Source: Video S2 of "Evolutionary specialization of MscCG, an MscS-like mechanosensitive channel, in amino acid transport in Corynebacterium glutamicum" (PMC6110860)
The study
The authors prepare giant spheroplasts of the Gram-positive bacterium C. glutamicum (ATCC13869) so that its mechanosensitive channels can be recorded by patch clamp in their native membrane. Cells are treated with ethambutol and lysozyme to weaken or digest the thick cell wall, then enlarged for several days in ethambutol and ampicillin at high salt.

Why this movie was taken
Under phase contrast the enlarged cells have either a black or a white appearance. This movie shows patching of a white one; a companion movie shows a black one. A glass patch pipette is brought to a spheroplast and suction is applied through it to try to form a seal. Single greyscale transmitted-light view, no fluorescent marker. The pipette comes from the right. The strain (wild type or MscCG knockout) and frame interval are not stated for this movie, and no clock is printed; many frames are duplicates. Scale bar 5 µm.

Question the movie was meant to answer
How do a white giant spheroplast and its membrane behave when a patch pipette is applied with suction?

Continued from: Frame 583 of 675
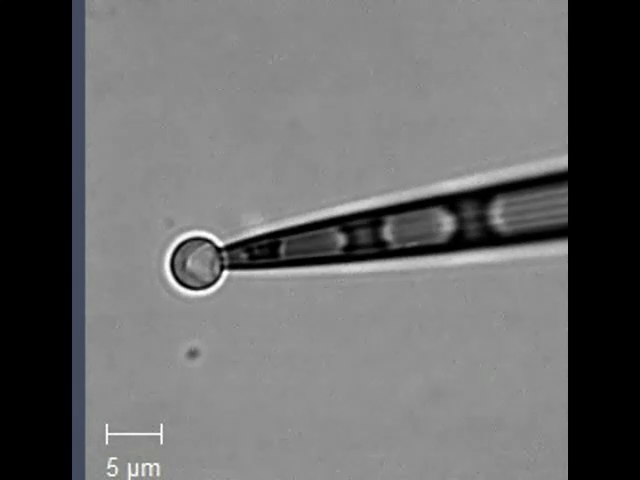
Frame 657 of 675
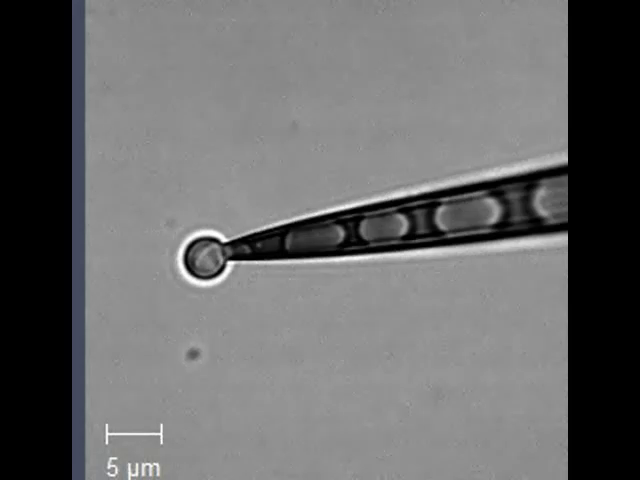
The spheroplast gives up a ninth length of envelope, confirming that the short segment at the mouth was a new tongue. Its front creeps to about 5 µm inside, then surges to about 8 µm. A rear boundary follows about 3.5 µm inside, and both ends move on slowly, leaving a capped piece about 5.5 µm long. It has probably pinched off, although beaded material behind it could still hide a tether. A rounded segment about 2 µm long at the mouth may be a tenth tongue.

The body drops from about 4.9 to 4.0 µm, mostly during the surge, nearly halving its remaining volume; it now holds only about 5–6% of its starting volume yet stays round and closed. It also follows most of the pipette's small sideways shift, so the tip now probably outcompetes floor adhesion. The angular line persists, as expected for a wall remnant or fold left on a shrinking membrane.

Farther in, the older pieces shorten in wider glass without fusing. Continued budding makes a stable patch unlikely.

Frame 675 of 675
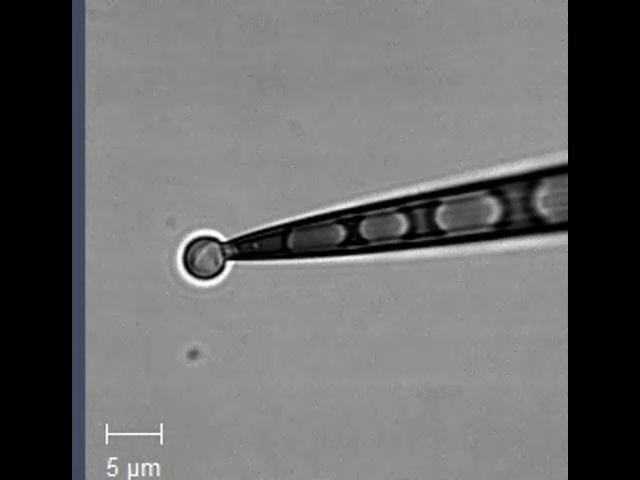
The spheroplast has stopped yielding as the movie ends. Its body stays round at about 4 µm, and the ninth piece creeps only about 0.1–0.2 µm deeper while the older capsules keep their lengths, caps and fluid gaps. The rounded segment at the mouth retreats instead, from about 2 to just over 1 µm inside, keeping a curved leading end. It was therefore probably a short tenth tongue, still joined to the cell, that is now slipping back as suction eases or membrane tension outweighs it. The beads ahead of it stay almost in place.

Over the whole movie, this white spheroplast fed most of its envelope and contents into the pipette as a chain of apparently closed pieces without visibly bursting. Its surface therefore behaves like fluid, resealing membrane with little load-bearing wall, although the persistent line across the body may be a wall remnant. Flow into the tip would relieve tension rather than hold a stretched patch, but sealing and channel opening would need electrical recording.

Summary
*C. glutamicum* normally has a layered wall that shapes and braces its plasma membrane. In this giant spheroplast, drug treatment had weakened that support, leaving a round body about 10 µm across (frame 1). Contact at frame 29 released cleanly, and renewed contact by frame 37 initially drew in little visible envelope. By frame 83, a tongue about 5 µm long had entered the pipette, so suction was almost certainly acting. From there to frame 657, envelope and contents entered in pauses and surges. After each surge the tongue closed behind itself, producing about nine apparently separate pieces, the first pinching near frame 121. Neighbouring pieces became continuous in four mergers, near frames 443, 447, 491 and 553, and those that stayed in view rounded into capsules. The body stayed round as it shrank to about 8.4 µm by frame 373, 7 µm by 469 and 4 µm by 675, leaving roughly 5–6% of its starting volume. At the end flow had stopped and a short last tongue slipped back, probably because suction was balanced or eased. No bursting was seen.

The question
The movie answers partly. This white spheroplast is highly deformable: suction draws its envelope far into the pipette (frames 83 and 169), and separate capped pieces form while the body survives (frames 267, 373, 525 and 675). Its surface behaves like fluid, resealing membrane with little load-bearing wall, at least at the contact. Aspiration work elsewhere also found *C. glutamicum* giant spheroplast membranes much softer than those of *E. coli* [PMC7835871]. Fluid gaps and repeated budding argue against a stable stretched patch, but a tight seal cannot be judged without electrical resistance. In the companion movie, a black spheroplast instead holds one aspirated dome that lengthens only slightly and stays in the tip when the pipette is pulled away. Channel opening, membrane tension and suction pressure are not shown. One cell of each kind, with unmatched pipettes and unstated suction, cannot establish a general difference.

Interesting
First, separation recurs about 3 to 4 µm inside the mouth as each surge ends, often as a streak along one wall that leaves beads (frames 121, 247, 373, 525 and 631). A leak along the glass may pinch a narrow neck there, or wall material may. I am confident of the recurrence, not the cause or complete scission. Membrane dye with photobleaching would reveal tethers; varying tip shape and suction would test geometry.

Second, the tongues carry roughly two or more times the area that the shrinking round body gives up. Folds or internal membrane may be a reservoir; lumen width limits confidence. Membrane dye would show the source. Adjacent pieces also merge, then round up; bilayers may fuse, or hidden necks may reopen. Labelling lipid and contents separately, with fast imaging, could distinguish them.

Third, a dense rim patch (frame 373) gives way during one surge to a line across the shrinking body (frame 457), still visible in altered form at the end (frame 675). It could be a wall remnant, membrane fold or internal membrane, and the patch and line may differ. Confidence in its nature is low. Fluorescent D-amino acids given during growth, with membrane dye and confocal sections, would test this.

